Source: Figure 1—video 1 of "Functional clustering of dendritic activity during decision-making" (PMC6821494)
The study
The authors use a custom two-photon microscope to record calcium signals in the soma, dendrites and spines of single pyramidal neurons in the anterior lateral motor cortex of head-fixed mice doing a whisker-based task: sense a pole (sample), wait (delay), then lick left or right (response).

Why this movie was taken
It is an example of the image registration used to correct recordings for brain motion. The neuron expresses the calcium sensor GCaMP6f (brighter when calcium rises). Many small fields (24 x 12 µm) placed along chosen dendrites are scanned in sequence, about 14-15 sequences per second. Top: registration target in yellow, single timepoints in blue; red arrows are the calculated shifts of each imaging field, drawn 3x real size. Bottom: soma ΔF/F (blue) and detected licks (stars; caption says green, they look yellow), with the task epochs labelled. Clock 0 to 7.13 s; scale bar 20 µm. The cell type is not stated; a soma in view suggests a layer 2/3 neuron.

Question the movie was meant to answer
How are the imaging fields displaced over time relative to the target during a trial?

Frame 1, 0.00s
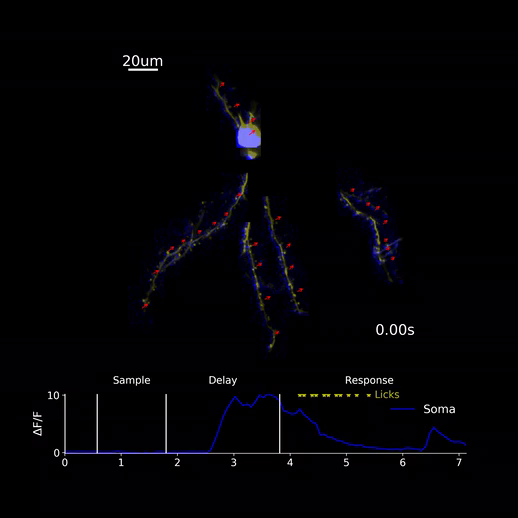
The system is one pyramidal neuron in the anterior lateral motor cortex, probably layer 2/3, inside the living brain of a mouse about to perform a whisker-guided licking task. Its soma and spiny dendrites carry GCaMP6f. Spines receive most of the excitatory input, dendrites integrate it, and the soma fires when depolarised enough. Spikes open voltage-gated calcium channels, while synaptic input can raise calcium locally through NMDA receptors. In other work, many neurons in this area hold activity through the delay, linking the sensed pole to the coming lick. The head is fixed, but the brain still shifts with breathing, pulse, posture and licking. Since spines are about a micrometre across, such shifts could move them out of a scanned field or mimic calcium changes, so the movie asks how far each field strays from the target.

Before the sample epoch, the neuron is quiet: somatic ΔF/F lies near zero and the dendrites are faint at this timepoint. The soma's strong signal reflects its large indicator-filled volume, not firing. The tissue is already slightly offset: arrows across soma and dendrites point in roughly the same direction, and after the threefold scaling most imply about 1–2 µm. That fits largely shared movement of the tissue, with modest local differences.

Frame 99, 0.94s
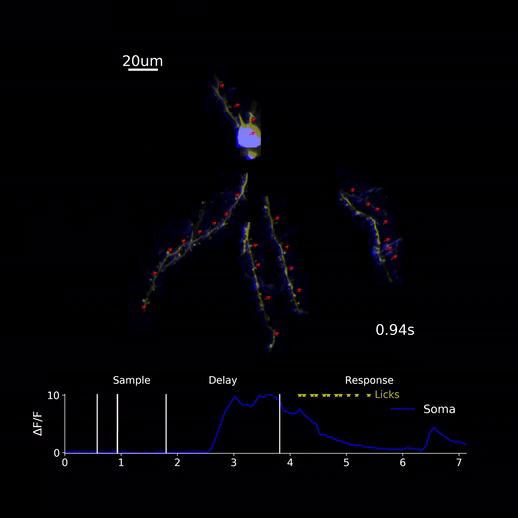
The neuron stays silent as the trial enters the sample epoch at about 0.58 s: somatic ΔF/F remains near zero through the first 0.36 s of sampling, and no dendrite shows a sustained brightening. A strong burst would probably have registered by now, because GCaMP6f rises within roughly a tenth of a second. A lone spike or subthreshold input could still be missed, so the cell may be receiving touch-related input without firing much. It could also simply not be tuned to this phase.

The tissue stays close to where it was, about 1 µm from the target. The far end of the long branching dendrite settles slightly nearer its target within the first 0.3–0.4 s, before sampling starts, so sample onset did not cause it. The remaining offsets still point broadly the same way, which supports mostly shared motion. The small differences between branches, well under a micrometre, could be slight tissue deformation or registration error in dim fields.

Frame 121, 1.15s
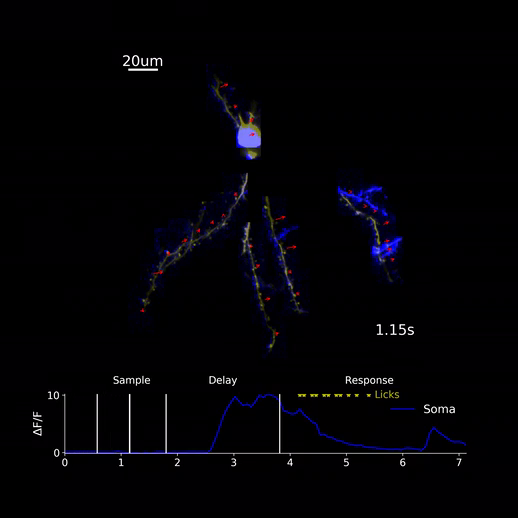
Calcium rises in fine processes beside and across the recorded dendrites while the neuron's own soma stays silent, with ΔF/F still near zero midway through sampling. A short process next to one central dendrite lights up faintly by 1.01 s. By 1.08 s, two larger groups of processes along the most lateral dendrite brighten sharply, and they stay bright at 1.15 s. The main dendrites barely change, so a spike spreading back from this soma is unlikely. The processes probably belong to another GCaMP6f-expressing neuron that is active during sampling; fibres moving into focus remain possible.

One spine at a bend of the distal long branch also brightens between 1.08 and 1.15 s while its parent dendrite stays at rest. Calcium confined to a spine fits local synaptic input, probably through NMDA receptors, that is too weak to fire the cell.

Shared motion now describes the tissue less well. Offsets grow to about 2 µm in parts of one central dendrite but shrink or turn along much of the long branch and the lateral dendrite. Because fields are scanned in turn over about 70 ms, one quick movement could catch each field at a different phase; local deformation or registration error could add to it.

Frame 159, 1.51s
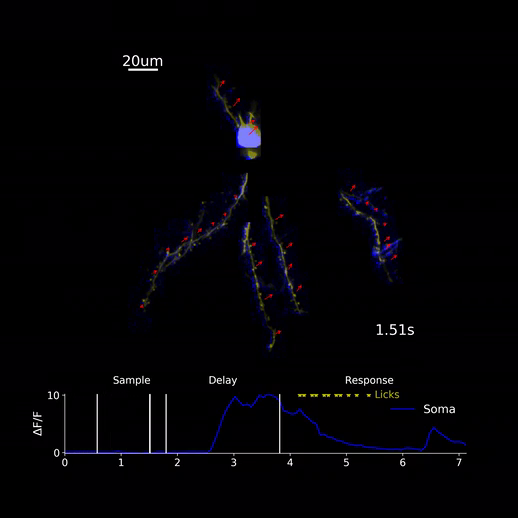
The calcium rise beside the recorded dendrites is now ending, and this neuron's soma stays silent through late sampling. Both groups of processes along the lateral dendrite stay near their peak until about 1.30 s, then fall to a faint level by 1.51 s; the short process beside the central dendrite is nearly gone. A fast rise, a short plateau and a decay over about 0.2 s fit a brief burst of spikes followed by calcium clearance. Because the processes dim in parallel while the dendrites they touch keep their brightness, a single neighbouring neuron is the likeliest source. The smooth fade despite large lateral swings makes fibres drifting into focus less likely, though depth shifts cannot be excluded.

The spine at the bend of the distal long branch stays bright as these processes fade, so its input outlasts that burst. Its parent dendrite remains at rest, which keeps the event local.

The tissue jerks, then regains a shared direction. From 1.15 to about 1.44 s the fields shift by over 1 µm between scans and point in different directions, the soma swinging sideways by about 2 µm. By 1.51 s most offsets align again, reaching about 2.6 µm at the soma but under 1 µm at the long branch's tip. That unevenness again fits movement during the scan or local deformation.

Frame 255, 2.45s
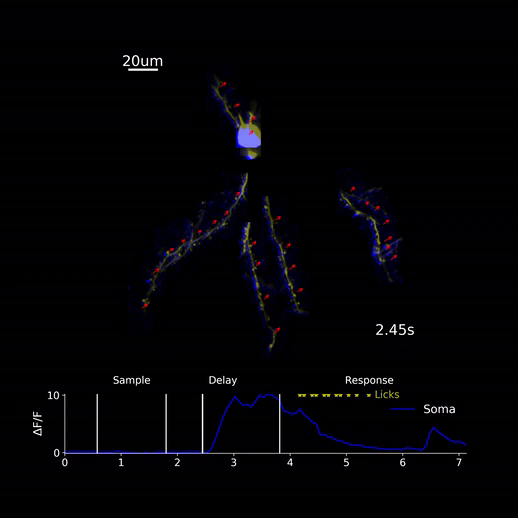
This neuron stays silent through the end of sampling and the first 0.65 s of the delay, with somatic ΔF/F still flat and the dendritic trunks at rest. The cue to wait, with the pole's position now held in memory, has therefore not yet driven it to fire detectably. Some of its spines are active, however. The spine at the bend of the distal long branch remains bright through the change from sampling to delay. A second spine farther along the same branch is dim at 2.23 s, rises from about 2.30 s and is still bright at 2.45 s. Because the shafts beside them do not brighten, local synaptic input below spike threshold is the likeliest cause, although a fibre of another cell touching each spine cannot be excluded.

The neighbouring processes along the lateral dendrite keep dimming to a faint residue, with no second rise, which supports a brief burst during sampling.

The tissue moves more as one: the soma's offset falls to roughly 1.3 µm while the long branch's tip rises to a similar value, with most arrows aligned. Nothing jumps at delay onset, so the animal is probably fairly still while waiting.

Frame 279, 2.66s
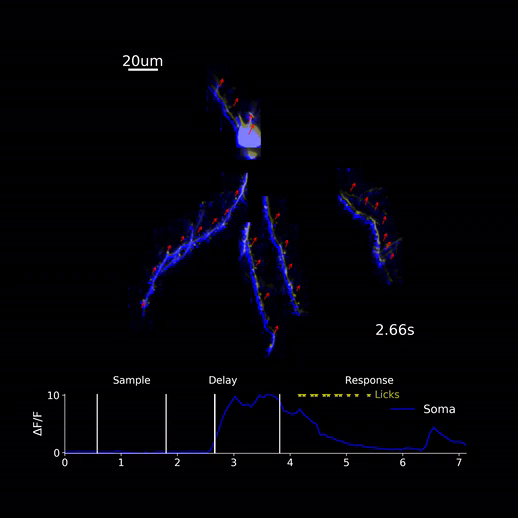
The neuron has now begun to fire, about 0.8 s into the delay. Somatic ΔF/F leaves baseline by 2.59 s and reaches just over 2 by 2.66 s. Calcium rises at 2.59 s along the long branch and the whole of one central dendrite, only weakly in the other central dendrite, and not in the lateral dendrite or the branch above the soma; by 2.66 s every recorded dendrite has joined. Such a cell-wide rise within about 0.1 s fits a burst of spikes spreading back into the dendrites and opening voltage-gated calcium channels. Since the fields are scanned in turn, spikes starting partway through a scan would appear only in fields visited later, so the early branches need not have led. Local input there is possible, but 70 ms sampling cannot settle the order. With no lick until nearly 4.2 s, the firing could reflect planning.

The processes beside the lateral dendrite do not clearly join in, further support for another neuron.

The soma's offset nearly doubles to about 2.3 µm while the long branch's tip eases to about 1.2 µm. Motion cannot explain brightening across so many dendrites, but it displaces the active processes from their targets.

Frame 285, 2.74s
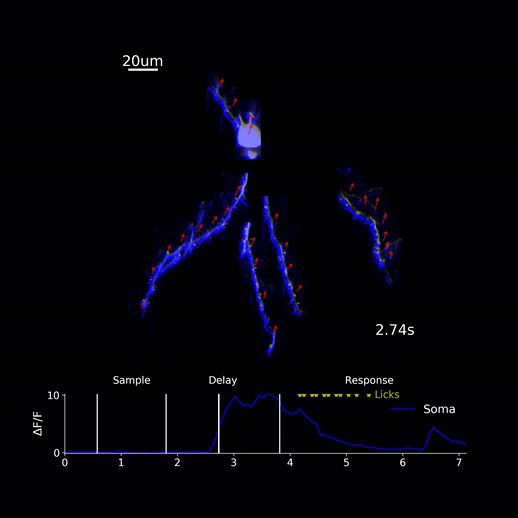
The neuron is still firing: somatic ΔF/F nearly doubles from just over 2 to just over 4 in this one 70 ms scan. In other work, GCaMP6f responds to a single spike with a small transient that peaks within about a tenth of a second, so this size and steady growth imply many spikes. The cell's drive has probably moved from subthreshold to sustained, although the sensor's slow, nonlinear response hides individual spikes.

Calcium is still rising in every recorded dendrite, by roughly a third on average over the previous scan, and the piece just below the soma, which began to brighten at 2.66 s, brightens strongly. That supports cell-wide calcium entry from back-propagating spikes. The lateral dendrite and the branch above the soma are proportionally behind, which may again reflect when each is scanned rather than weaker spike invasion.

The soma's offset eases to roughly 2.1 µm while the proximal long branch's rises from about 1.3 to 2 µm and its tip barely moves. That uneven displacement does not track the calcium rise.

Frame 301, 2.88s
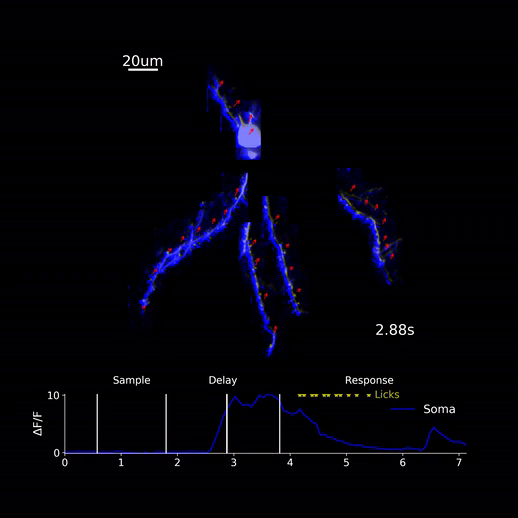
The neuron is still firing about 1.1 s into the delay, with no lick until nearly 4.2 s. Somatic ΔF/F climbs from just over 4 to about 7.7 over two scans, near 2 in the first and about 1.4 in the second. Because GCaMP6f sums calcium from many spikes, a climb this steady fits sustained firing rather than one burst followed by decay. The slowing could mean a lower spike rate, calcium clearance catching up with entry, or the sensor nearing saturation.

The dendrites reach their brightest so far at 2.88 s, about a sixth above 2.74 s on average, and the lateral dendrite catches up with a clear rise. Spikes therefore seem to invade every recorded branch. The soma looks unchanged although its trace nearly doubles, so the display is clipping it; the dendrites are clipped only in their brightest parts, so their rise is probably real and slightly underestimated.

The tissue eases back: the proximal long branch falls from about 2 µm to 1.4 µm from its target and the soma from 2.1 to about 1.6 µm, turning more sideways. Calcium keeps rising as offsets shrink, so motion is not producing it.

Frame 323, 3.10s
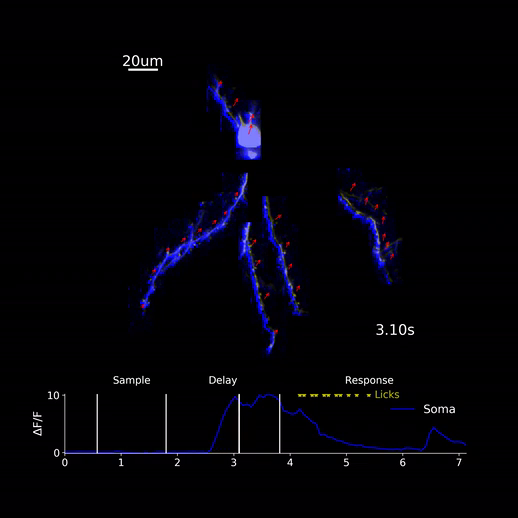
The neuron's drive now drops, about 1.3 s into the delay. Calcium passes its peak in the dendrites first: their average signal slips by 3.02 s and is about a quarter below peak by 3.10 s, with the long branch, the central dendrites and the lateral dendrite all dimming. Somatic ΔF/F is still climbing, from about 7.7 to nearly 10 at 3.02 s, before easing to about 9 at 3.10 s. The most likely reading is that the spike rate has fallen enough for clearance to outpace new entry. Thin dendrites show this sooner because calcium signals decay at different rates in soma and dendrites (PMC6974354), and their small volume probably clears quickly. A thin side process of the long branch dims most, as that would predict.

Because soma and dendrites can both still fall, sensor saturation alone does not explain the end of the climb.

The soma's offset grows from about 1.6 to 2.1 µm and turns again, while the long branch ends near 1 µm after brief fluctuations. A parallel dimming of branches in many separate fields is hard to explain by such small lateral shifts, though depth motion remains unmeasured.

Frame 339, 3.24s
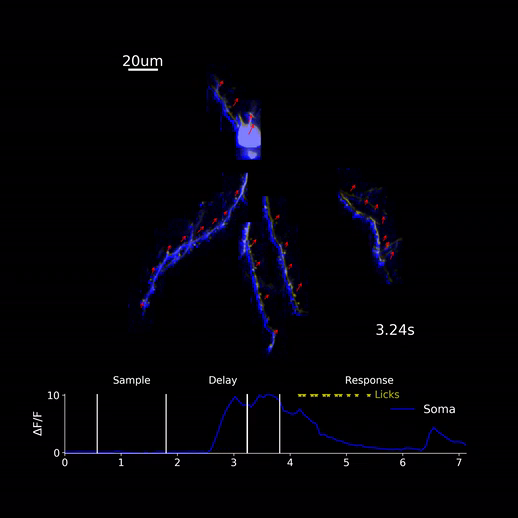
The neuron fires much less about 1.4 s into the delay than during the climb. Dendritic calcium keeps falling, from about three quarters of its peak at 3.10 s to a little over half at 3.24 s, in the long branch, both central dendrites and the lateral dendrite alike. Somatic ΔF/F slips only from about 9 to 8.4 by 3.17 s, then holds nearly level to 3.24 s. The large soma probably clears its accumulated calcium slowly and so hides the slowdown that the dendrites report.

The dendritic fall slows in the last scan and does not reach rest, so some spikes probably still invade the branches. A strong slowing therefore fits better than a complete stop, although slow clearance of a large load could hide a short silence.

The soma's offset holds at about 2.1–2.3 µm and the long branch's stays near 1–1.5 µm, with arrows closely aligned. No lateral jump accompanies the dimming, which makes motion an unlikely cause, though depth shifts are not shown.

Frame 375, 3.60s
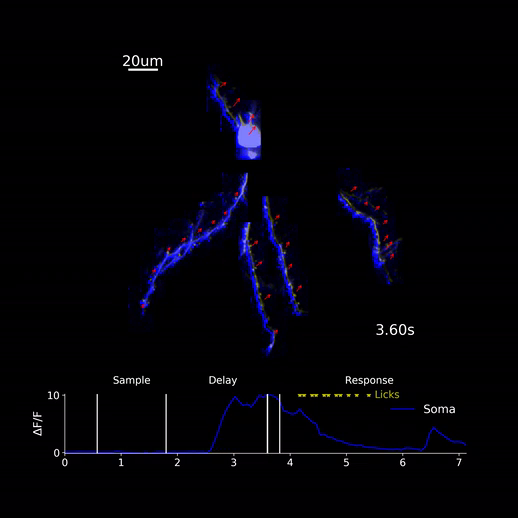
The neuron is driven harder again late in the delay, after a near-lull, with no lick until nearly 4.2 s. Dendritic calcium bottoms out at about 40% of its peak at 3.31 s, then jumps to above 60% by 3.38 s and about 75% by 3.46 s, where it stays to 3.60 s. Somatic ΔF/F follows the same course more shallowly, from about 8.2 at 3.31 s to about 10 by 3.46 s. Renewed calcium entry in every branch and the soma needs new spikes spreading through the cell, so this is a second bout of firing rather than one unbroken response. Delay activity in this trial is therefore sustained but uneven, consistent with a planned lick held in memory.

The dendrites do not regain their first peak while the soma slightly exceeds it. The second bout is probably weaker, and the soma's new calcium adds to what it had not yet cleared.

The soma's offset falls briefly to about 1.2 µm at 3.31 s, then returns to about 2.4 µm. Somatic offsets are similar at 3.24 and 3.60 s despite different ΔF/F, and all branches brighten together, so lateral motion does not explain the renewed rise; depth motion remains unmeasured.

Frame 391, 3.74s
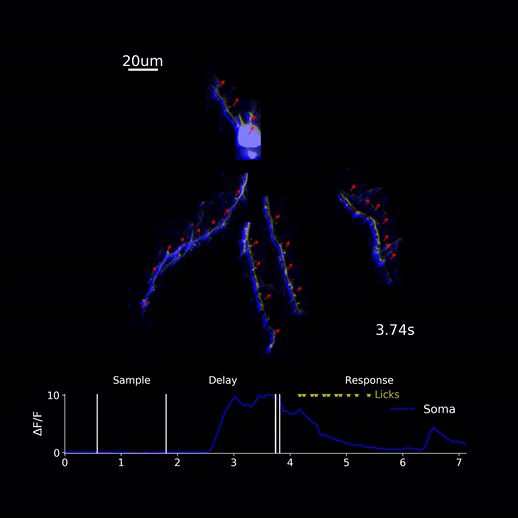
The neuron's firing falls off before the delay ends. Calcium drops in all the recorded dendrites, from about 75% of peak at 3.60 s to about 60% at 3.67 s and 45% at 3.74 s. Somatic ΔF/F stays near 10 through 3.67 s and is only slightly lower at 3.74 s. A fall of about two fifths within 0.15 s in long, central and lateral branches together means few spikes can still be invading them; the soma lags, probably because it clears a large calcium load slowly. The go period has not begun and no lick is detected until nearly 4.2 s, so neither can have started this decline. The cell's drive may peak before the movement is released, or simply end its second bout here.

The thin side processes of the long branch dim most, as expected if small volumes clear calcium fastest.

The tissue moves more nearly as one. The soma's offset eases to about 1.9 µm, while the long branch's proximal part and tip rise from about 0.8 to roughly 1.3 µm. This lateral shift would not explain dimming in every dendrite.

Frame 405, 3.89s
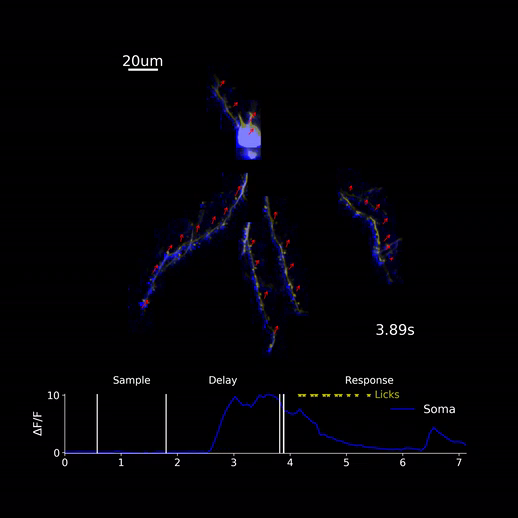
The neuron's output keeps collapsing across the change from delay to response at about 3.81 s. Dendritic calcium falls from about 45% of peak at 3.74 s to 30% at 3.82 s and 20% at 3.89 s, continuing the decline that began around 3.67 s with no clear break at the epoch change. Somatic ΔF/F now follows, from just under 10 to about 9 by 3.82 s and about 7.5 by 3.89 s. Because the dendrites had already lost well over half of their signal by 3.82 s, the go signal cannot have started the drop, and there is little sign that it hastened it. The first lick is still about 0.3 s away, so licking is not the cause either.

The long, central and lateral branches dim together, as expected if hardly any spikes invade them. The soma's steeper fall is probably the delayed clearance of calcium from the same loss of firing.

The soma's offset turns sideways and eases to about 1.6 µm, while the long branch's middle grows from roughly 0.9 to 1.5 µm. Motion could add to that branch's dimming, but the soma nearing its target makes lateral shift an unlikely cause of its fall; depth motion remains unmeasured.

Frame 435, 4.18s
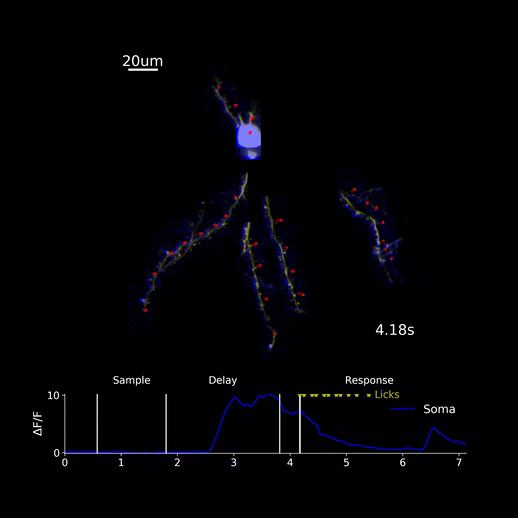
The neuron has probably stopped firing, or nearly so, by the time licking starts. Dendritic calcium drains to rest in every main branch, from about 20% of peak at 3.89 s to near zero by 4.10–4.18 s. Somatic ΔF/F eases from about 7.5 to 6.9 by 4.03 s, then edges back to about 7.5 by 4.18 s, but no dendrite brightens with it and the piece just below the soma keeps dimming. In another trial of this same neuron, a somatic rise early in the response came with a large dendritic rise. Spikes are therefore a poor explanation for the small bump here. The still-high somatic signal is probably calcium left from the delay, which the soma clears slowly.

Small spots on the distal long branch, including the spine at its bend, stay bright after the trunk dims. They could reflect continuing local input or slower clearance.

Between 4.10 and 4.18 s, as the first lick is detected, many offsets swing sideways and the soma's falls to about 0.8 µm. That fits lick-related brain movement. The somatic bump coincides with it, so a depth shift bringing the soma into better focus could produce it.

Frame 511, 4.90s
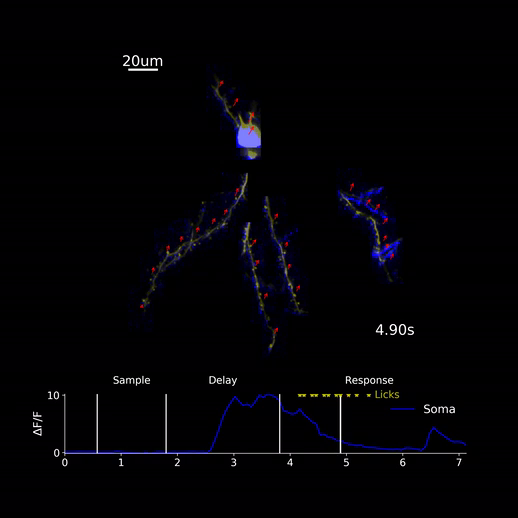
The neuron stays quiet while the animal licks. Its dendrites remain at rest throughout, so few or no spikes invade them, while somatic ΔF/F drains from about 7.5 at the first licks to about 2 by 4.90 s with no rebound at later licks. Its drive therefore fits planning better than pacing each lick. The average fall, halving in about 0.4 s, is slower than GCaMP6f's known decay after a few spikes, as expected for slow clearance of a large calcium load. The steepest step, from about 5 to 3 just before 4.54 s, has no counterpart in the dendrites or in the piece below the soma, and the soma is still moving then, so motion may contribute. The bright distal spots also fade.

Calcium rises again in the same two groups of processes beside the lateral dendrite, in two waves: visibly from about 4.47 s to a first peak at 4.61 s, then a partial fall by 4.75–4.82 s, then a second rise at 4.90 s, which the short process beside the central dendrite joins. Since this cell is silent, a neighbouring neuron active in both sampling and licking is likelier still.

The soma's offset returns from under 1 to over 2 µm by 4.39 s, and most arrows then realign by 4.54 s despite continued licking.

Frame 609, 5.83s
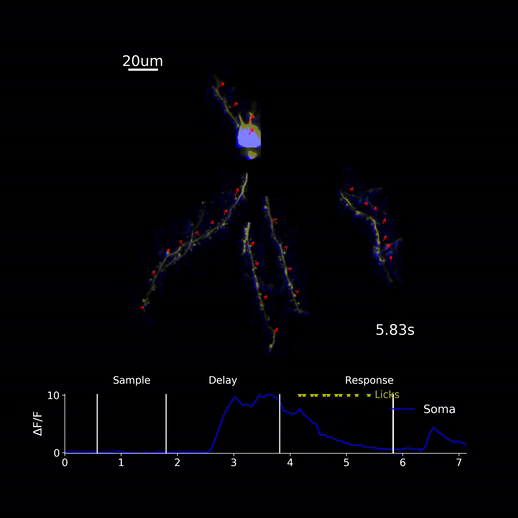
The neuron stays silent as the licking bout ends, with no sign that it drives individual licks. Somatic ΔF/F slides smoothly from about 2 to 1.6 by 5.04 s and about 0.7 by 5.83 s, with no bump at the last three licks, ending near 5.4 s. This tail is slow for GCaMP6f and still sits above the pre-trial baseline. Its smoothness, with every dendritic trunk at rest, favours gradual clearance of a large calcium load.

One spine is an exception. The spine at the bend of the distal long branch, at its resting level during late licking, roughly doubles its signal from 5.69 s while its parent dendrite stays dim. As during sampling, this fits local synaptic input that does not fire the cell.

The neighbouring processes beside the lateral dendrite dim together after 4.97 s, to a faint residue by about 5.33 s. Their calcium starts falling while licks continue, so this probable second neuron seems tied to part of the response rather than to every lick.

The soma's offset eases from about 1.9 to 1.6 µm. Many dendritic offsets shrink below 1 µm at 5.83 s and point in scattered directions, a small movement without a detected lick.

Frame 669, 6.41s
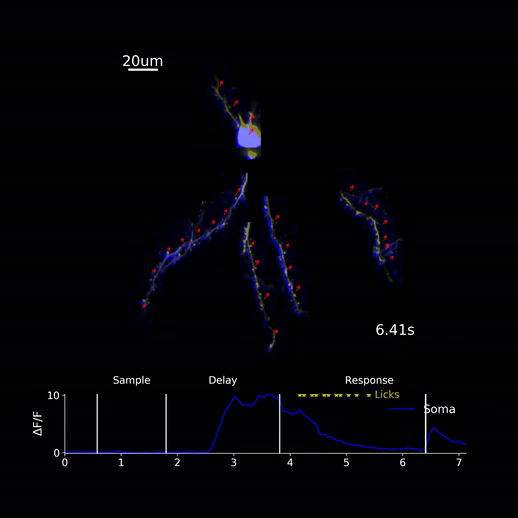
The neuron starts to fire again about a second after the last detected lick, so this new drive does not follow licking directly. Somatic ΔF/F stays near 0.6–0.8 until 6.34 s and reaches about 1.5 at 6.41 s, when calcium is already up along the long branch and the whole length of one central dendrite. The other central dendrite, the lateral dendrite and the branch above the soma change little. These are the same early and late branches as at the first burst's onset at 2.59 s. A repeated pattern fits a fixed scan order, with spikes starting mid-scan and reaching only the fields visited later. Input specific to those branches is possible but not needed.

Before the burst, the spine at the bend of the distal long branch is bright in most scans from 6.05 to 6.34 s while its parent shaft stays at rest, so it is probably receiving local input. One spine could contribute only a small part of the drive that fires the cell.

The neighbouring processes stay faint, again acting separately. Many dendritic offsets grow slightly, to about 1 µm, while the soma's stays near 1.6 µm. Such small lateral shifts cannot readily explain brightening along entire branches.

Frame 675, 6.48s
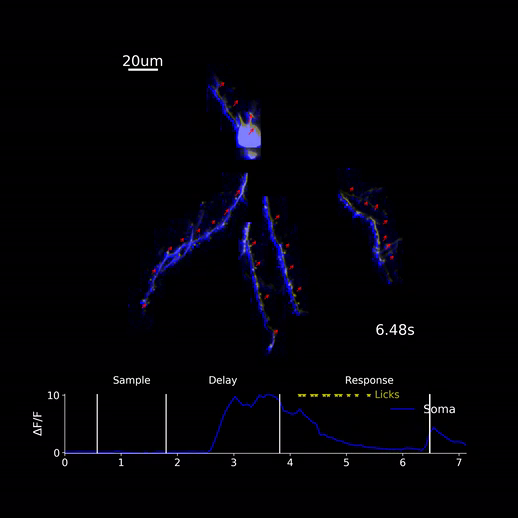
The neuron's new burst now involves the whole cell. In this single scan, calcium rises in the dendrites that lagged at 6.41 s: the second central dendrite, the branch above the soma, the lateral dendrite and the piece just below the soma. Somatic ΔF/F climbs from about 1.5 to between 3 and 3.5. This catch-up within about 70 ms favours spikes that began partway through the previous scan and then spread back into every branch. Input confined to the long and central branches now looks less likely, though local input could still have helped trigger the burst.

The lateral dendrite's trunk brightens while the neighbouring processes beside it stay faint, further support that they belong to another cell. The animal is not detectably licking, so what drives this burst is unknown.

The tissue barely moves: the soma's offset stays near 1.6 µm and most dendritic offsets are unchanged. Lateral motion therefore cannot explain brightening this widespread.

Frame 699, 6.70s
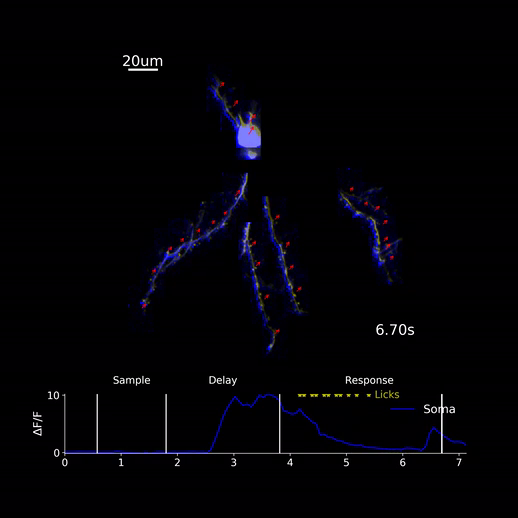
The neuron's second burst is brief and already over, or nearly so. Somatic ΔF/F peaks just above 4 at 6.55 s, then falls to about 3.3 by 6.70 s. The dendrites fall much faster: their average signal, a little under 60% of the delay peak at 6.55 s, is about 24% by 6.70 s, halving in roughly 0.12 s. A drop this fast is what GCaMP6f shows after spiking stops, so the cell has probably stopped firing or dropped to a few scattered spikes. The soma's slower fall again fits slower clearance from a bulky compartment. The delay response instead climbed for about 0.4 s to near 10 and was renewed by further firing, so this later drive is transient rather than sustained. Nothing shown here identifies its source, since no licks accompany it.

The long branch, its thin side processes and the central and lateral dendrites dim in parallel, which fits calcium clearance throughout the cell once back-propagating spikes become scarce.

The soma's offset grows only slightly, from about 1.6 to 1.9 µm, and most dendritic offsets stay near 1 µm. Lateral motion therefore cannot readily explain the cell-wide dimming, though depth motion remains unmeasured.

